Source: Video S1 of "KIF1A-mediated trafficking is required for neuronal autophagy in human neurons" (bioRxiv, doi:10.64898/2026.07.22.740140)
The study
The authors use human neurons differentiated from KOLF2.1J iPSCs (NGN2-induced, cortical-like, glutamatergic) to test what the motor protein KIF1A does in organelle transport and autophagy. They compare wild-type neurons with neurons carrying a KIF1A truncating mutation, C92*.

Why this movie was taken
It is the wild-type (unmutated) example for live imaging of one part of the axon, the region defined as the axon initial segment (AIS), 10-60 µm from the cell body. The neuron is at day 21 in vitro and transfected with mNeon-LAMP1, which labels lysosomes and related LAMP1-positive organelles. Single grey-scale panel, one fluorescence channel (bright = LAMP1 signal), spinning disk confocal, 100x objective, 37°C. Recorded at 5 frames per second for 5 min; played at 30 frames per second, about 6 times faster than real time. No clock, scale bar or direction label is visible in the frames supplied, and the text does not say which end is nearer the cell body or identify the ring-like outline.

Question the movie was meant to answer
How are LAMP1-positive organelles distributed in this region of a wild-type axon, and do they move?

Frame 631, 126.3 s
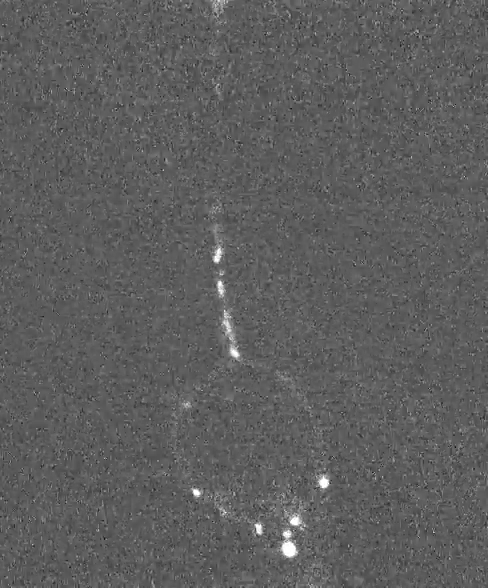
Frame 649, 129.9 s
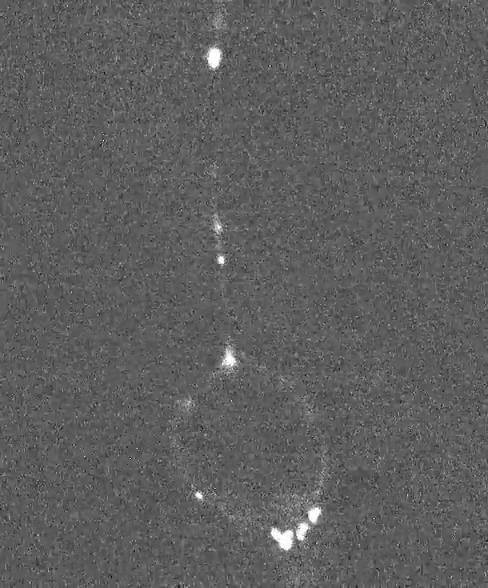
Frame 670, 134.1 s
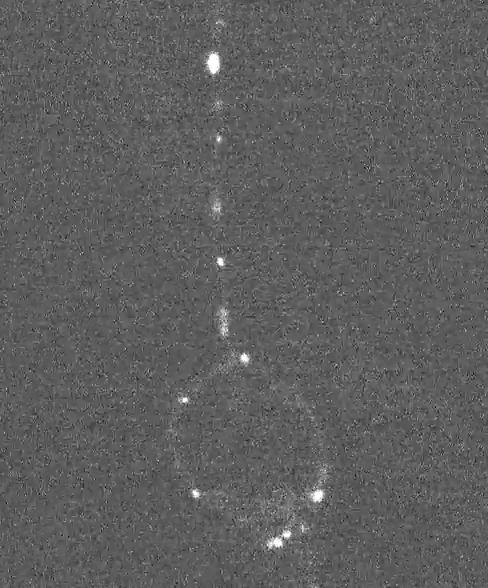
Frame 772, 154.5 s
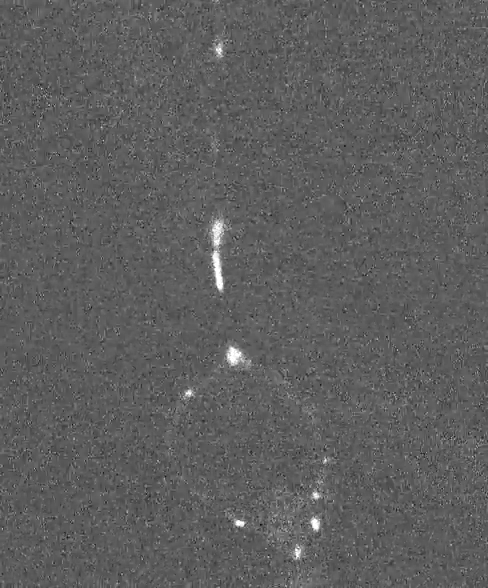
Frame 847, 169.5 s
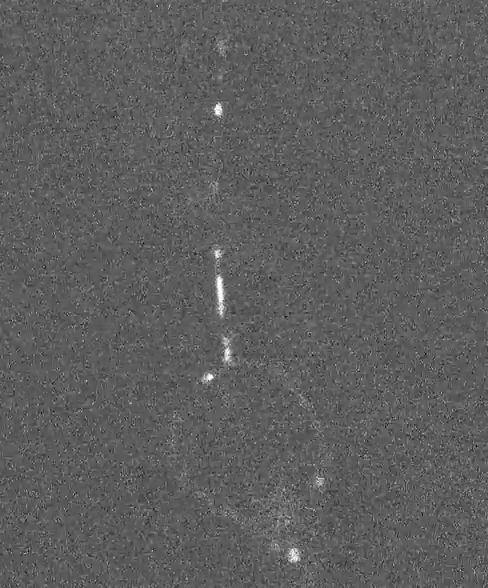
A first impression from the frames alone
A LAMP1 streak rooted at the exit repeatedly extends into the axon and draws back. Seen: a nearly continuous streak reaches out from the exit at 126.3 s and has contracted into a triangular exit signal by 129.9 s. An elongated signal leaves at 134.1 s, is joined to the exit at 137.1 s and is back by 141.3 s. Another extends from 151.5 s and yields the free rod. A last elongated signal draws back at 171-174 s. Established: kinesins can pull tubules from lysosomes, and a pre-axonal zone controls lysosome fission and axon entry in rat neurons [PMC8302662]. Inference: one anchored, tubulating compartment may be producing axonal carriers here, with most attempts failing. A file of unresolved small organelles is the main alternative.

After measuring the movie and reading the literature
Lysosome-like rods leave the cell body and return
In one human neuron, elongated lysosome-marker signals about 2-3 micrometres long move out from the start of the axon and come back; in at least three of the five episodes the moving signal is separate from the exit for part of its path, so one anchored tube is not established.

The question was whether one LAMP1 compartment, anchored where the axon leaves the cell body, repeatedly throws out and withdraws a tubule. The tests that would settle it, bleaching one end, super-resolution or a luminal dye, cannot be run on this movie. It shows one neuron at 0.6 s sampling.

The elongated signals are real. Of five episodes in the claimed window, one fits an anchored streak. At 125-130 s a signal in contact with the exit reaches about 3 µm into the axon and shortens again. Even there, a dip separates a compact exit spot from the streak and deepens to a visible gap at 126.6 s.

Three of five have a detached phase. The object at 132-137 s starts in contact, is then separated by background, and is joined to the exit again at 136.8 s; that last step is too large to be sure it is the same object. A smaller one follows. The signal drawing back at 168-173 s is a free rod arriving from the axon, not a streak pulled from a root. The remaining episode, at 152-153 s, is a beaded line; a free rod appears 0.6 s later, so its origin there is plausible but not captured.

The best reading is elongated carriers, or closely coupled organelles, that leave and re-enter the exit region. Several measurements go against it. The rod keeps 40-43 px for only three frames of travel, then shortens to 32 and 19 px. As it arrives, the signal is continuous with the exit, where another elongated signal had sat for about 5 s. The exit dims as the axon streak brightens at 125-127 s, as an anchored tubule would predict. Clipping makes core uniformity useless, and puncta half a micrometre apart would look continuous. The movie farther along the axon shows separate organelles forming and leaving a rod-like signal. The KIF1A-null movie, the only other one with an exit, gave no clear example, but crowding prevents a claim of absence.

The authors' kymograph of this movie plots the rod, its return and the zigzags without marking them. The nearest opened paper reports elongating and retracting lysosomal tubules in rat neurons with disrupted ER tubules, and two-way LAMP1 traffic in control axons. Tubular newly made LAMP carriers are also known. What is left is small: at most two rod episodes in one human axon, of untested membrane continuity, identity and motor.

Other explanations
(a) File or cluster of unresolved separate organelles: about 0.33 overall, more likely than not for episode 4, which is beaded. For: puncta spaced 8 px or less would dip only about 10-15%; S3 shows separate organelles forming and leaving a rod-like signal; rod length varies between frames. Against: three frames of coherent travel at 40-43 px.

(b) One anchored compartment that tubulates and retracts (the reader's claim): about 0.17. For: 1 of 5 episodes fits (1); the exit box falls from 311 to 224 units as the axon box rises from 324 to 622, then the change reverses; signals join the exit at the start of episode 2, in episode 4 and at the end of 5. Against: the boxes include other puncta; a dip separates spot from streak; 3 of 5 episodes have a detached phase.

(c) Movement in and out of focus: about 0.05 as the main cause; it may explain the dim line becoming a bright rod in 0.6 s. Frame repeats are excluded for these frames and the soma outline shows no drift.

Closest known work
Nearest: PMC8302662 (opened, passages). Rat hippocampal neurons: ER tubules and P180/kinesin-1 promote lysosome fission and axon entry at a pre-axonal region; after ER-tubule disruption, enlarged lysosomes make unstable tubules that elongate and retract after failed fission; in control proximal axons LAMP1 organelles move both ways (17 out, 15 back). Same: LAMP1, soma-axon border, elongation and retraction, two-way traffic. Differs: those tubules were reported in the soma of perturbed cells; here an unperturbed human neuron, with objects in the axon and often detached. Left as new: only that elongated LAMP1 signals make short out-and-back trips in the first 7 µm of one human axon.

PMC11868546 (opened, passages): newly made LAMP2A in tubular organelles, RUSH-LAMP1 tubules budding from the Golgi, and biosynthetic LAMP carriers entering axons of neurons. A plausible identity, untested here; the passages read give no out-and-back rods.

PMC13734103 (opened, passages): AIS microtubules restrict KIF1A-driven entry of degradative lysosomes and admit less degradative LAMP1 vesicles; passages read give no rod dynamics.

PMC5412567, PMC11300884 and PMC12459091 (endosomal or lysosomal tubulation): search abstracts only, not opened.

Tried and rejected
Core uniformity as a test of a single tubule: rejected, clipping flattens bright cores. Constant rod length as proof of one object: holds for only three frames at 168.0-169.2 s, then 32 and 19 px. Fluorescence exchange between exit and axon: suggestive for anchoring but other puncta enter the boxes. Enrichment of long runs near the soma: 45 of 49, but driven by two rod episodes. S2 as a no-KIF1A control: no absence claim possible. Frame repeats, drift and motion blur: rejected for 124-174 s (blur by inference).

